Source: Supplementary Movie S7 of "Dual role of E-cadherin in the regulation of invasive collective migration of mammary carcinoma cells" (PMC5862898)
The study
The authors film sparsely plated cell lines, mainly the mouse mammary carcinoma line 4T1, and alter the amount or activity of the cell-cell adhesion protein E-cadherin to test what it does in cell contacts and migration.

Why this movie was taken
It tests partial interference with E-cadherin adhesion in MCF10A, a non-tumorigenic human breast epithelial line. E-cadherin adhesion needs calcium, and EGTA binds calcium. Cells were grown for 24 h on fibronectin-coated dishes (10 µg/ml). Left panel: untreated control (MCF10A con). Right panel: a separate dish with 1 mM EGTA added just as filming began. Phase contrast, 10x/0.3NA objective; no fluorescent marker, so grey levels show only cell shape and optical thickness. One frame every 5 min; the printed clock runs from 0 to 495 min, although the legend says 120 min in total. Scale bar 50 µm.

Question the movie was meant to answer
Do the shape, cell-cell contacts and movement of MCF10A cells differ with and without EGTA, and if so how and when?

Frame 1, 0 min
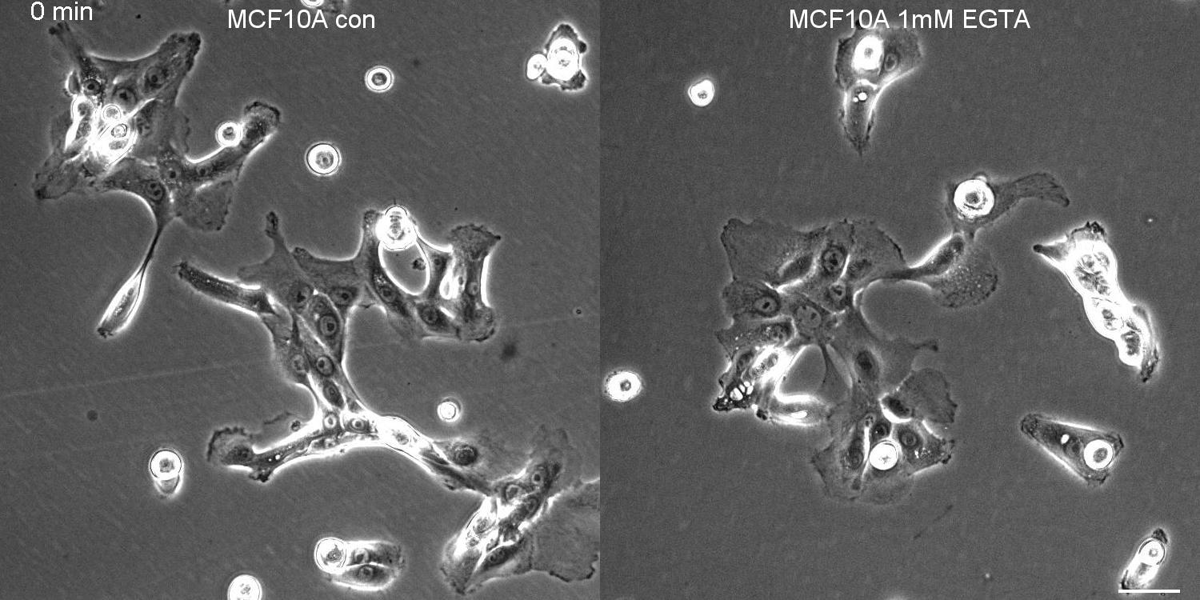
MCF10A breast epithelial cells hold together through E-cadherin, whose extracellular domains need bound calcium to stay rigid and pair with cadherins on the neighbouring cell. Inside, catenins couple those pairs to actin, so a junction both resists pulling and helps restrain protrusion where cells touch. Integrins grip the fibronectin and give traction to lamellipodia at free edges. The experiment shifts this balance: 1 mM EGTA should bind much of the medium's calcium, probably weakening cadherin bonds without abolishing them, while integrins, which can also use magnesium, may keep their hold.

At time zero both dishes contain cohesive, well-spread islands, so the EGTA has not visibly acted yet. Interior cells lie closely apposed, while outer cells extend thin, ruffle-edged lamellae onto bare substrate. Cells already pull against their contacts: control islands are drawn into multicellular strands with one elongated cell on a thin tether, and in the EGTA dish a cell with a fan-shaped lamella stays joined to the main island by a narrow stalk. Nearby, a chain of thick, poorly spread cells remains compact. Round, refractile cells in both dishes could be mitotic, loosely attached or dying. Island shape and size already differ between dishes, so each must be judged against its own start.

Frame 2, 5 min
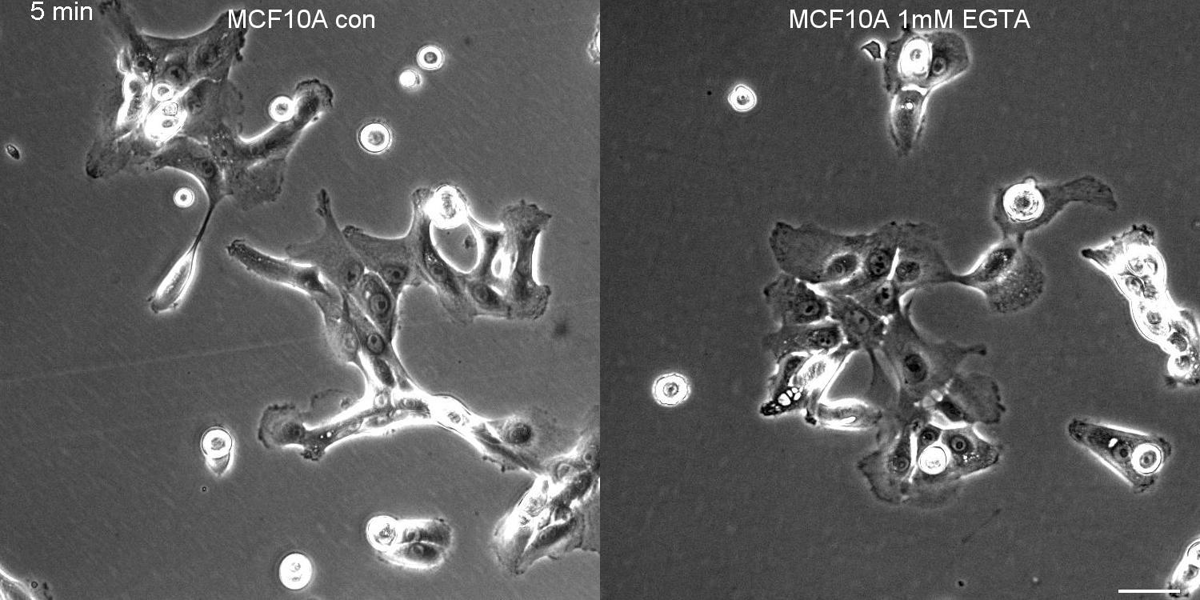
The EGTA-treated cells are already coming apart at their shared borders, within the first 5 min. Bright slits now separate cells that were closely apposed inside the main island, and near its lower end a broad-lamella cell is divided from its neighbours by gaps crossed by thin strands, probably the last attachments or retraction fibres. In the pair above the island, a bright border now divides the cells and the lower one has narrowed. The compact chain has become more beaded, its cells bulging individually.

This speed fits loss of calcium from cadherin ectodomains: bonds weaken, and the cells' existing actomyosin tension probably pulls the membranes apart. It is too fast to need new gene expression. Release is partial, since the narrow stalk still holds and the island keeps its overall form. Outer lamellae remain spread, so integrin grip on fibronectin persists.

Control cells show no comparable slits, and their thin tether is intact. Both whole fields shifted together, which is stage movement, not migration.

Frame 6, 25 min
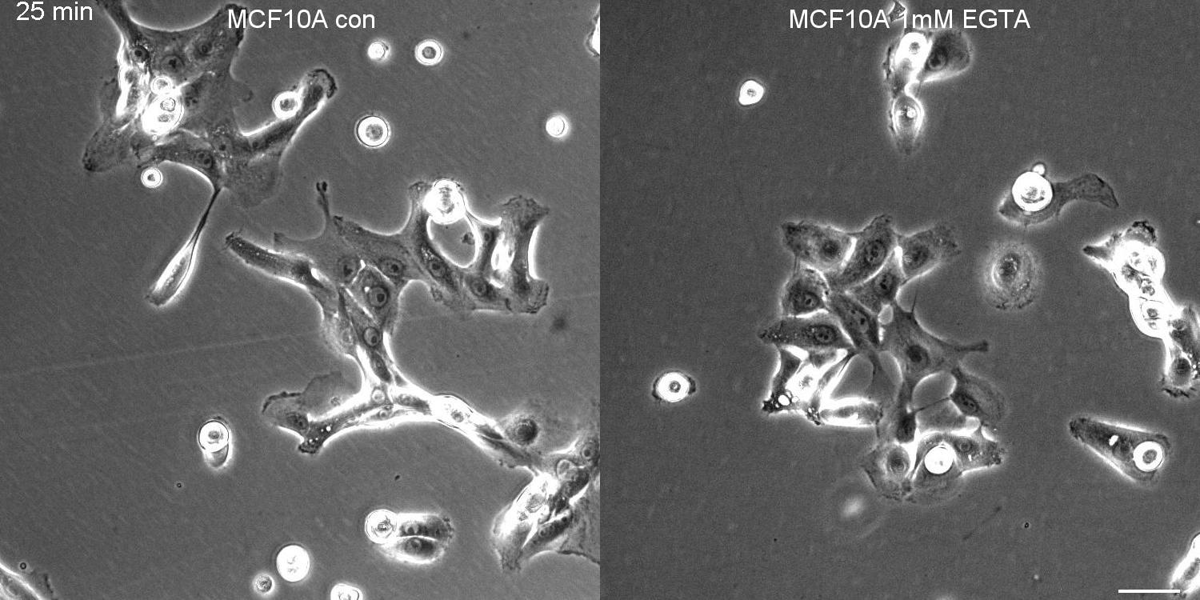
The EGTA-treated cells pass from rapid release to individual reshaping. By 10 min the stalk from the fan-shaped cell to the main island has given way and the cell has recoiled into a compact form, showing that this link carried tension. Its other bridge, to the cell above, thins to wispy strands by 15 min and is gone by about 25-30 min. Meanwhile the cell spreads again as a nearly radial lamella, so its integrin adhesion and actin protrusion still work; having lost its one-sided contacts, it has probably lost the cue that polarised it.

Within the island, slits open into gaps mostly by 15 min, then change slowly. Cells draw in and become separately outlined, but remain joined at points and by thin strands, one spanning the lower gap. This fits weakened cadherin bonds plus contraction, though EGTA may also alter contractility directly. The upper right cell retracts, then extends outward again. The island has loosened, not dispersed.

Control islands keep their contacts, and their tether still holds.

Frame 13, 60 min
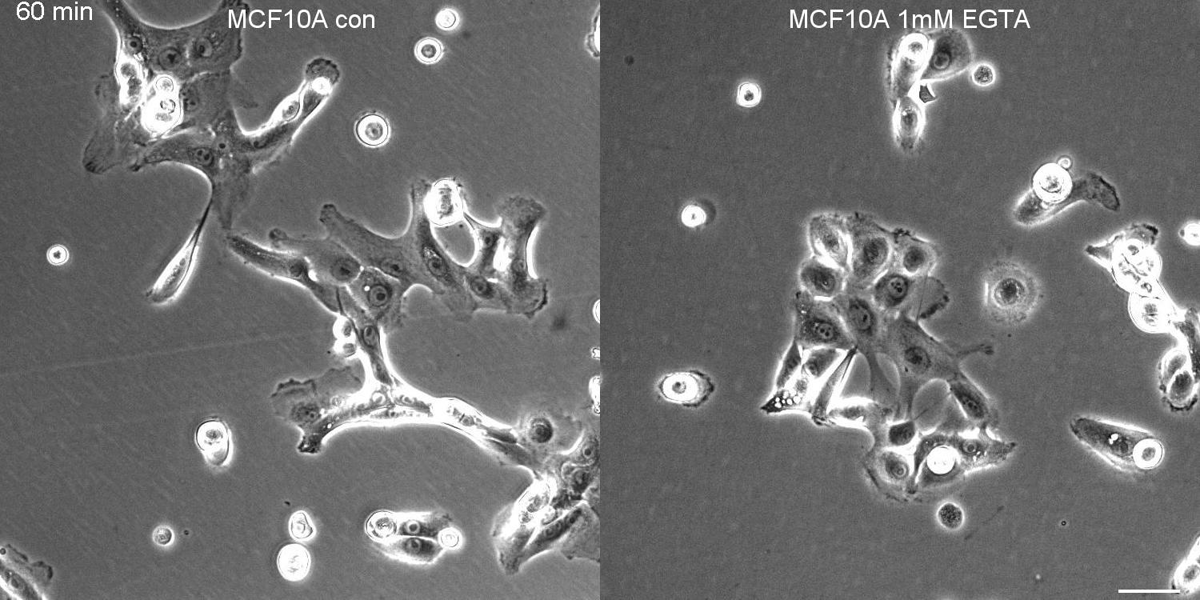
The EGTA-treated island partly closes its slits, so the early loosening was not a one-way march to dispersal. From about 35 min the cell edges spread or press into several gaps, and by 50 min a nearly continuous free edge spans the top. The cells do not gather as a body: most upper nuclei stay within a few micrometres of their places, and only one cell on the left shifts inward, by roughly 15-20 µm. Edge remodelling against neighbours explains this better than a general contraction of the island. Residual calcium may let some cadherin bonds hold or re-form, but phase contrast cannot show whether true junctions returned.

Protrusion continues: after 40 min a cell on the island's right flank fans out a ruffled lamella, while the upper right cell draws in its own. Lower gaps persist. The detached radial cell stays spread in place, consistent with lacking a front-rear axis.

Control islands remain connected. One cell's narrow protrusion gives way to a broad lamella, and the upper island's lamella extends toward its neighbour. A strand cell rounds up by 45 min, shows a dark bar that is probably aligned chromosomes, and is two bodies by 60 min, so it is dividing while its strand holds.

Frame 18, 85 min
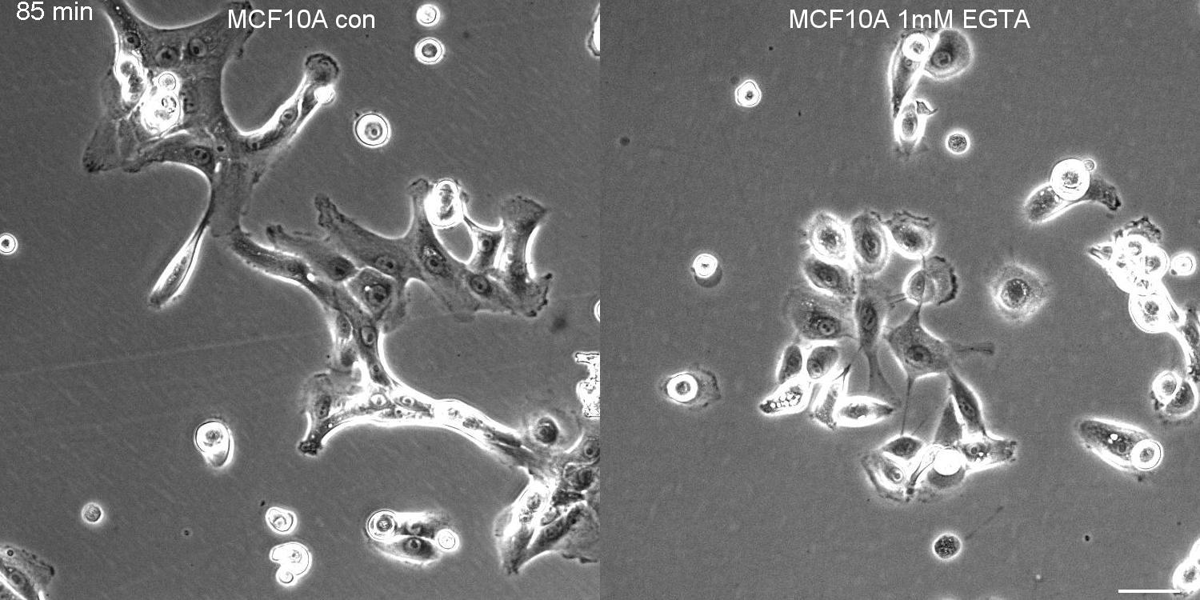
The EGTA-treated island is loosening again, so the slit closure seen up to 60 min was transient and probably did not restore strong junctions. At 60-70 min the right-flank cell still has a broad body behind its ruffled lamella. By 75 min that body has contracted into a small round form, held to its neighbours by thin strands, while the lamella stays spread. Protrusion and integrin grip thus outlast the loss of broad cell contact. The cell below narrows too, keeping only a fine tether to the lower group, and slits reopen among the upper cells. Weakened cadherin bonds probably yield whenever neighbours contract or pull, making contacts intermittent. The detached cell briefly extends one side of its lamella but does not travel.

Control cells remodel without parting. The upper island's lamella reaches its neighbour by about 65 min and appears to join it, and a broad lamella on the lower strand retracts by 80 min without breaking that strand. The two daughters of the strand cell flatten against the strand between 65 and 85 min, each with its own nucleus, so division and respreading happen without loss of cohesion.

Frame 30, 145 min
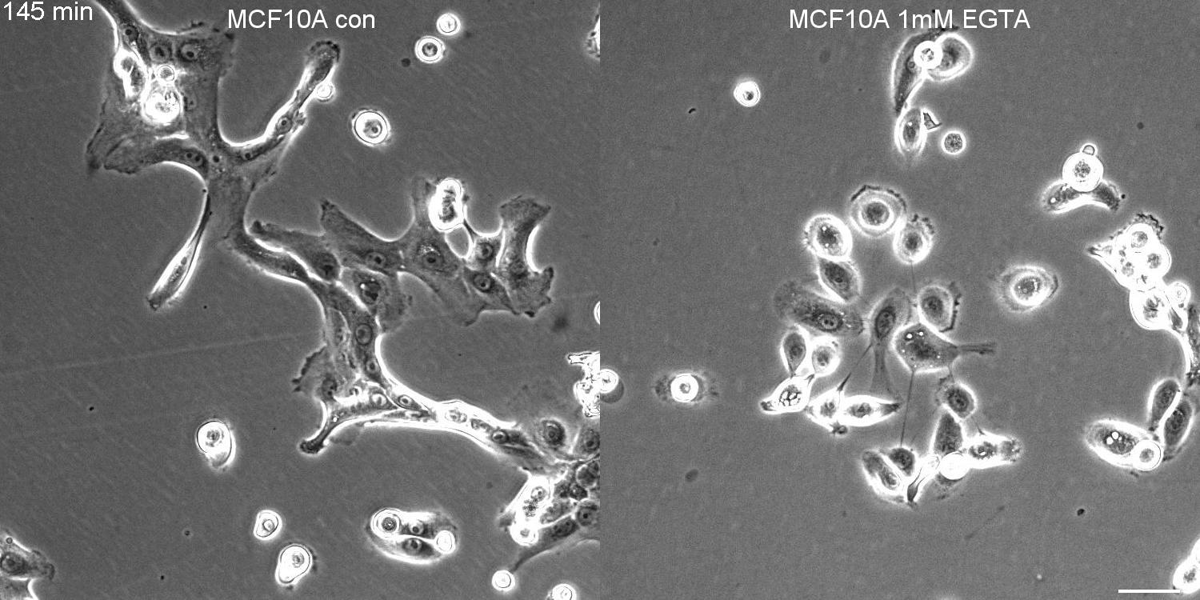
The EGTA-treated island is now breaking into smaller groups, as neighbours that pull or protrude in different directions part at weakened contacts. At the top, the middle cell extends a ruffled lamella outward from about 115 min and shifts away from the centre, opening a broad gap between an upper arc of cells and the core. The broad central cell loses its wide contact with the cell below by 115 min; that cell then shortens, leaving only a thin strand, which suggests tension at the failing contact.

Separation is still reversible. The right-flank cell's body moves into its lamella by 95-105 min, then the cell compacts and settles beside the central cell, still ruffling. A lower pair flattens and elongates, so spreading on fibronectin persists. The detached cell's ruffling becomes more one-sided, with almost no travel: protrusion alone is not producing migration. Drifting round cells are loose, not crawling.

Control strands and tether hold while lamellae come and go. Even here contacts are not uniformly tight: a slit lengthens between two parallel cells where the strand meets the neighbouring island, but their ends stay joined.

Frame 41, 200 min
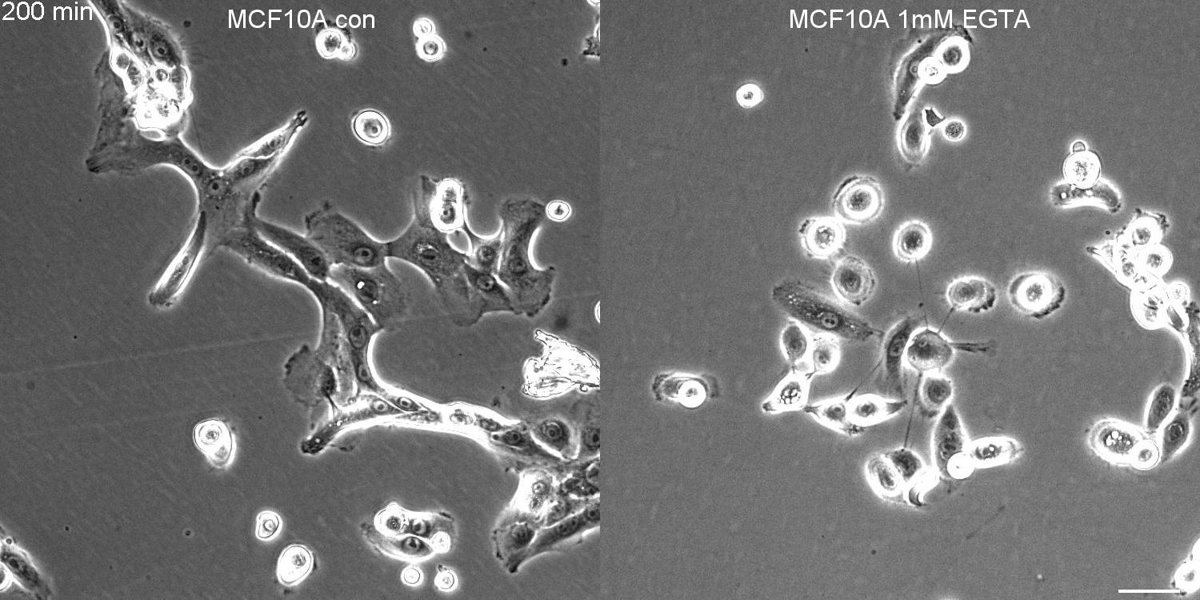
The EGTA-treated cells now separate by individual movement, while the remaining core pulls together. The right-flank cell leaves the central cell and travels roughly 25 µm toward the detached cell, ruffles on its leading side and a thin strand trailing behind. It probably moves because protrusion and fibronectin traction outpull a weakened contact. In the upper arc, the middle cell shifts outward toward its left neighbour, and the right cell loses its lamella, rounds up and keeps only a fine thread. Yet the broad central cell compacts, and the cell below closes up against it, so contacts are still being remade as well as lost. The detached cell thickens and rounds, still ruffling.

Control contacts fail too. In the upper island, a broad cell linking it to the strand withdraws its foot between 175 and 180 min and compacts against the island, leaving a fine thread; a second cell keeps the two joined. The upper strand's end cell is already on a thin neck by 175 min, and between 195 and 200 min it detaches and rounds up while the strand tip stays behind. Elsewhere one broad contact narrows to a bridge but holds. Control separation is rarer and follows prolonged stretching.

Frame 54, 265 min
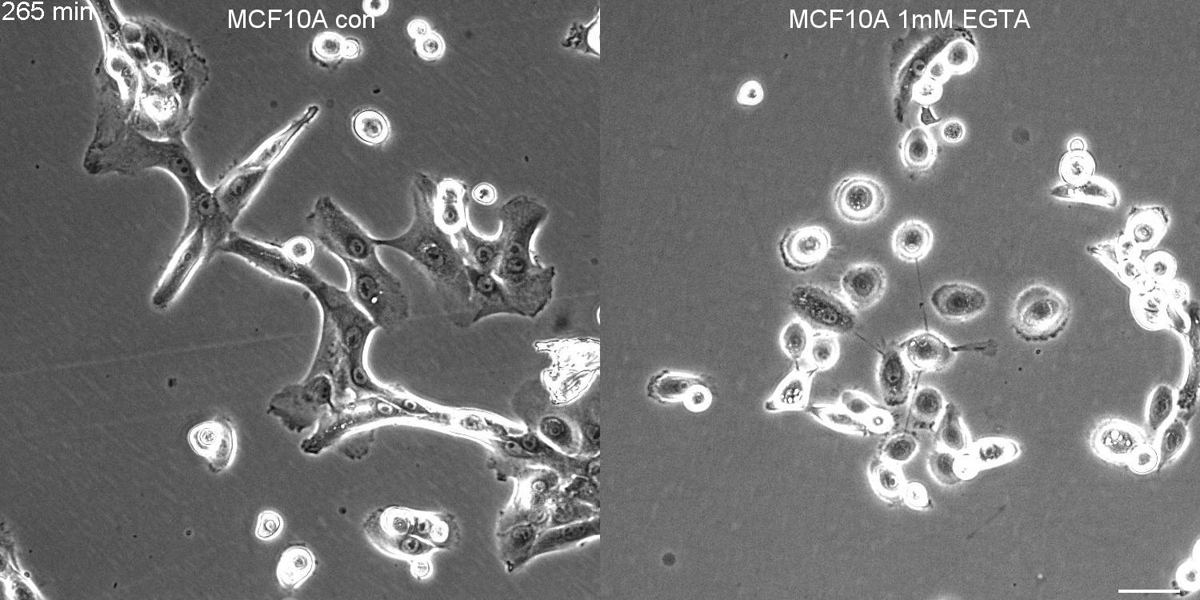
The EGTA-treated cells divide as well as protrude, so weakened contacts do not block mitosis. In the lower left group a cell rounds by 230-235 min and is two-lobed by 245 min; one daughter begins to flatten by 260 min while the other stays round. A cell of the lower right group rounds by about 230 min, holding thin retraction fibres, splits at 260 min, and both daughters have flattened by 265-270 min, so grip on fibronectin supports rapid respreading.

Other cells travel little. The right-flank cell loses its trailing strand by 210 min, ruffles irregularly, fans out almost radially by 245-255 min, then contracts to a smooth oval, barely advancing; once the contact is gone, its protrusion probably has no persistent polarity. In the core, the crescent-shaped cell peels from the central cell by 245 min and the cell below separates too, leaving threads, while a lower cell shifts up toward them. Contacts thus turn over without full dispersal.

In the control, the slit between the strand and the neighbouring island gapes wider as a strand cell beside it rounds up by 245 min, probably entering mitosis. The islands stay joined through one neighbouring cell, and the narrow bridge still holds: multiple contacts probably buffer local loss.

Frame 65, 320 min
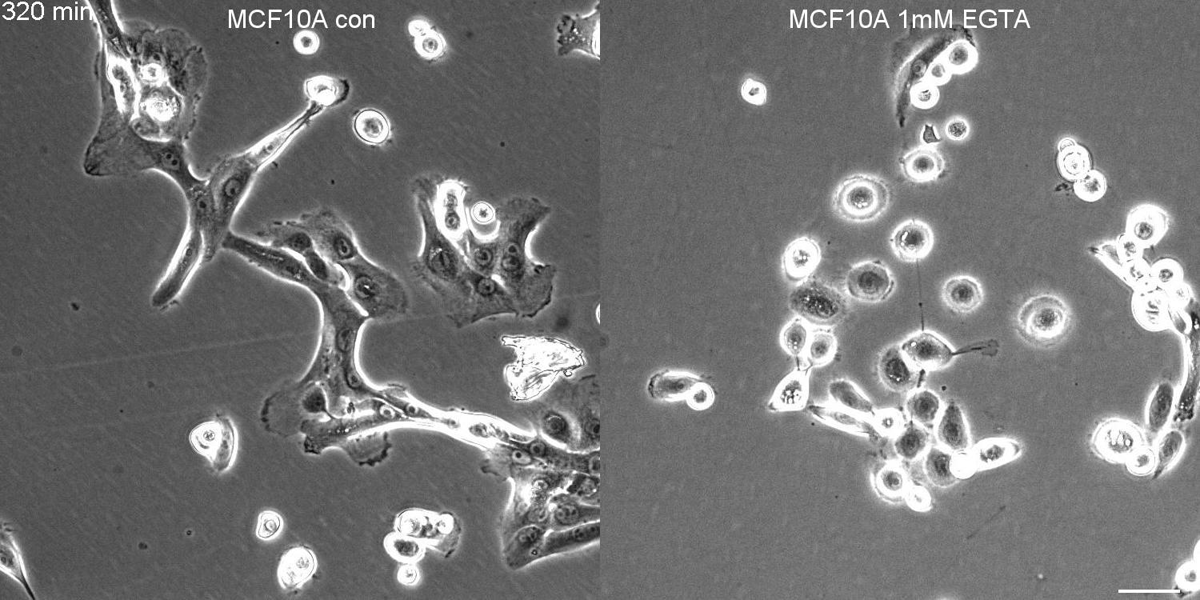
The control cells show contacts being replaced as well as lost. The rounded strand cell was in mitosis: it splits into two lobes by 275 min, and one daughter is flat by 290 min, the other by about 300-310 min. They spread between the strand and the neighbouring island, narrowing the gap to slits. The narrow bridge to the next island snaps between 305 and 310 min; its edges pull back, as expected of a tensed link. Meanwhile the end cell that broke off the upper strand at about 200 min, still carrying a small round body, crawls back, ruffles leading, by roughly 30 µm between 265 and 310 min, and meets the strand's tip by 315 min. It then puts out a lamella on its far side, so a detached control cell can move directionally and regain contact.

The EGTA-treated cells travel little, and the right-flank cell shrinks from oval to round. A thread from the flattened left-flank cell to the crescent-shaped cell is lost by 275 min; another, from the upper arc to the central cell, persists. The lower cells, including the recent daughters, nevertheless close into a compact cluster by about 300 min, their borders still separated by thin slits. Contraction now outweighs spreading in many cells, while local contacts are still remade.

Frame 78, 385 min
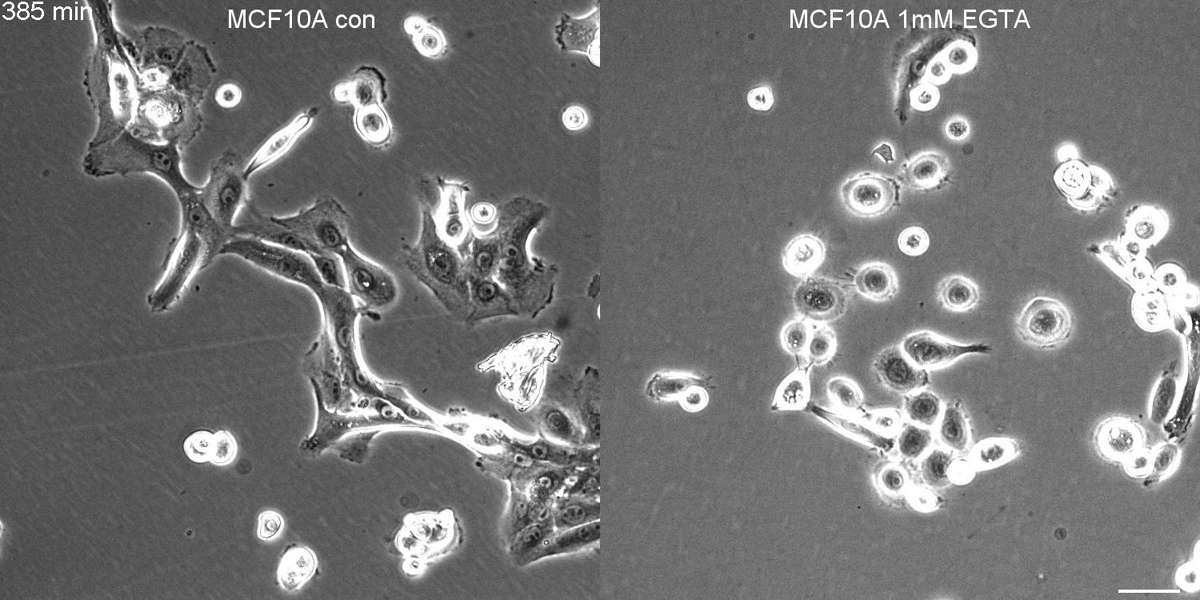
The control cells exchange one contact for another. The returned cell at the tip of the elongated cell flattens from about 340 min, advancing a ruffled lamella away from that tip, and meets a neighbouring round cell by 355 min. The stretched neck behind it gives way between 375 and 380 min, and the elongated cell recoils into a short spindle still rooted in the strand. The new lamella's traction probably overloaded a narrow, possibly immature contact. In the lower strand a slit widens beside one cell, crossed by fine bridges, and the broad lamellae at its bend draw in, yet the strand holds.

The EGTA-treated cells change shape more than position. A core cell loses its upward thread by 340 min; its slender side process thickens and the cell becomes tapered, still against its neighbour, suggesting renewed spreading. The right-flank cell ruffles on one side, then the other, switching between opposite flanks at about 325, 345-350, 365 and 375-380 min. It stays in place, because each protrusion collapses before it can pull the cell far. A cell above it shrinks into a bright sphere by 365 min, possibly entering mitosis, while an upper-arc cell extends a ruffled lamella toward its neighbour. Protrusion therefore survives, but in short bouts without a stable front.

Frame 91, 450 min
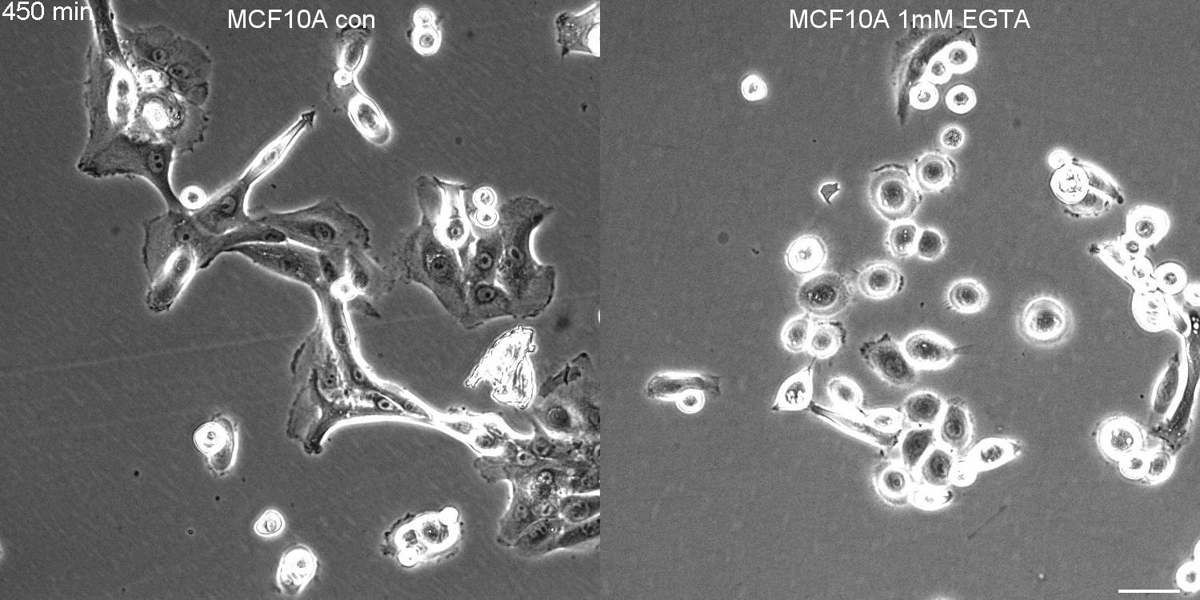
Cells divide again in both dishes. The EGTA-treated cell above the right-flank cell, round since about 365 min, elongates by 410 min, is cleaving by 415 min and is two cells by 425-430 min. Its daughters stay side by side but separately outlined and compact. In the upper arc, the left cell moves roughly 20 µm to meet its right neighbour, so these cells can still travel and regain contact when a protrusion is sustained toward another cell. The tapered core cell withdraws its process, while its neighbour spreads a ruffled lamella. The right-flank cell barely moves.

In the control, a cell where the strand turns, which had bordered the snapped bridge, draws in its lamella, rounds by 400-405 min and becomes two-lobed by 420 min, fitting division. One apparent daughter flattens rapidly, ruffling toward the nearby island, while the other stays thick; both remain with the strand. The recently detached loose pair elongates and pulls apart but keeps a narrow neck. Cohesion thus persists through rounding and respreading.

